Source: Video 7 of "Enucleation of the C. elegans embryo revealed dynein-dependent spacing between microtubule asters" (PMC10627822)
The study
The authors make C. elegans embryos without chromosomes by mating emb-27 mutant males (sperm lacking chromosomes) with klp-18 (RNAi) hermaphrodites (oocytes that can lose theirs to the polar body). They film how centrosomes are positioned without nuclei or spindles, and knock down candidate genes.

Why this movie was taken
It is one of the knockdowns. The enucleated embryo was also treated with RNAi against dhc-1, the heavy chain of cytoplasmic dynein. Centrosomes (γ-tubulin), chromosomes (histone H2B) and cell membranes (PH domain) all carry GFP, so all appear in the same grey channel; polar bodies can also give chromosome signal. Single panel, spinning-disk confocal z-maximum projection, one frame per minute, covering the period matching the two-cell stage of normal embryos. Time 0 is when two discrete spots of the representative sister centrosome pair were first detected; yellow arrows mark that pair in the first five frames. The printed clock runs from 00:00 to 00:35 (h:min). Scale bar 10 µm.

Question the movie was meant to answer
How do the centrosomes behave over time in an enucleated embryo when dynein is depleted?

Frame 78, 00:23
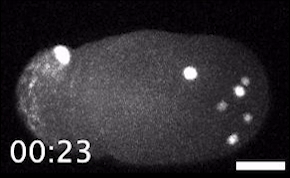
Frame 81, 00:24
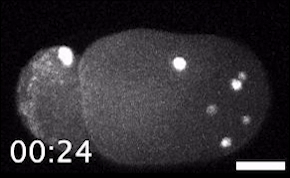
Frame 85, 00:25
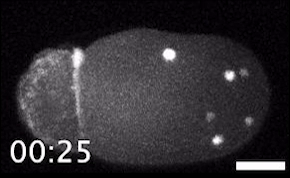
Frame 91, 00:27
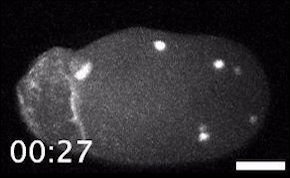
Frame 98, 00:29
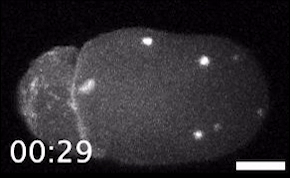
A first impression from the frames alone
An H2B body at the anterior surface seems to cross the new furrow into the centrosome-containing compartment. Seen: the compact H2B body sits on the anterior-lobe side of the notch at 00:24. At 00:25 it is stretched along the partition, and by 00:27 it lies on the posterior side with a faint haze between it and the notch. It then moves deeper each minute until 00:35, becoming broader and granular. The crossing coincides with furrow closure, so the furrow may have swept it in. Known: in C. elegans the second polar body is normally engulfed by blastomeres in later, multicellular stages. Inference: this could be furrow-assisted engulfment or fusion of a polar body, or oocyte chromatin that was never fully extruded, since reducing dynein can disturb meiosis. In either case the embryo may stop being chromatin-free partway through the recording, which matters for any late centrosome tracking. In a maximum projection the body could instead be sliding over the surface.

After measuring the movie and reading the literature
Polar body DNA appears drawn in with furrow
In one worm embryo meant to contain no DNA, a bright body, probably discarded egg DNA, ends up in projected images on the other side of a new cell partition and about 10 micrometres beyond it; it was most likely engulfed, but sliding over the surface or release into the cell are not excluded.

The limit comes first: this is one embryo seen as a maximum projection, no other movie of five repeats the full event, and the z-slices that could show true entry are not available.

A bright body, presumably polar-body chromatin, sits on the anterior surface of this dynein-depleted, supposedly chromosome-free embryo. For 24 minutes it stays within about 3 um of the outline and drifts along the surface, finally towards the anterior. As a furrow cuts off the anterior lobe it is on the lobe side (00:24), lies stretched along the partition (00:25), and at 00:26-00:27 is on the other side, with a faint haze towards the notch. The partition then stays nearly still to 00:33 while the body moves about 9 um beyond it, and it continues to 00:35. That core of the first observation holds in projection. Two details do not: depth stops increasing at 00:32, and the body is generally smaller, not broader, than before. It dims by about 40% while crossing, with centrosomes and cytoplasm stable, but partly recovers a minute later, so the dimming says little about release.

The most ordinary reading is engulfment (0.50). In normal embryos AB blastomeres internalise the second polar body about 5 minutes after the 4-cell stage, plausibly near the stage here. Whether the furrow drives the uptake or only coincides with it is untested. Sliding over the surface (0.27) remains possible: in V6 a body appears almost 14 um inside and later turns up at the edge. Chromatin free in the cytoplasm (0.20) would be the striking case. No membrane ring is resolved after 00:30, whereas V4 shows one, and body and centrosome come within 4.9 um. But V4's polar body is larger, a tight envelope would be hidden by glare, and no nucleus forms by 00:35.

V4 shows a partial, reversible inward shift at a furrow tip without dhc-1 RNAi. No second enucleated dhc-1 movie was published, so dynein dependence is untested.

I found no report of it in the paper, which says polar-body signals were outside the cytoplasm; its images of this embryo stop at 18 min. Figs 2, 4, 5 and S1-S6 were not opened. The central dhc-1 claim concerns the first 20 minutes, and the late centrosome spread begins before the crossing, so neither is undermined. What is left as new is one possible furrow-linked uptake, and caution about calling the last ten minutes chromatin-free. The 0.5 um stacks would decide.

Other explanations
1) Sliding over the top or bottom surface under the eggshell, never entering: about 0.27. FOR: V6's body looks 13.7 um inside and is later at the edge; this body slid along the surface for 24 min. AGAINST: it passes along the partition exactly as the furrow closes; it loses saturation, whereas V6's body keeps about 240-350 saturated pixels while it looks deep. Brightness can change with z, and the partial rebound makes this weak.
2) Chromatin free in the cytoplasm (polar body reopened, or never sealed off): about 0.20. FOR: no ring after 00:30 while V4 shows one; approach to 4.9 um from a centrosome. AGAINST: no round nucleus in about 8 min although centrosomes shrink and then split; brightness loss is partly reversed; V4's polar body is larger, so its ring is easier to see; approach may be flow or coincidence.
3) Bleaching, scaling or frame repeats: under 0.02; centrosome and cytoplasm values are stable when the body dims.
4) A merged centrosome cluster: under 0.02; the body is anterior and bright throughout, apart from the centrosome cycle.

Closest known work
Nearest: PMC11581207 (opened, passages): the second polar body is engulfed by AB blastomeres about 5 min after the 4-cell stage, in a phagosome, chromosomes condensed at first. Same: anterior H2B body taken into a cell at about this stage. Different: normal nucleated embryos, membrane marker proves uptake; in the passages read, no furrow transport and no dynein depletion or enucleation.
PMC7571700 (opened, passages): klp-18(RNAi) oocytes usually extrude chromosomes (1 of 4 two-furrow cases failed); in mei-1(RNAi), 3 of 11 oocytes closed furrows that regressed and released chromosomes back. Same: chromatin can return. Different: meiosis I.
PMC5087666, PMC10569601, PMC8963883 (not opened): midbody phagocytosis, meiotic cytokinesis, dynein in meiotic spindles; background only.
Left as new: one possible case of uptake in step with a furrow in an enucleated dhc-1(RNAi) embryo. No paper on this was found in open titles and abstracts.

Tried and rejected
First automatic tracker jumped to anterior membrane; discarded and replaced by a local half-maximum tracker, whose early centrosome distances include membrane spots and are not used. Automatic tracks failed in V2 and, after about frame 25, in V8; judged by eye. Automatic partition position failed at 00:34-00:35. The radial ring test gave smooth decay in the main movie but was not run on V4, so it has no positive control; V4's ring was seen by image only, and absence of a ring is weak evidence. Dimming as proof of content release: rejected, because brightness partly rebounds. Effect on the centrosome result: rejected, since the late spreading starts at 00:20-00:24, before the crossing.

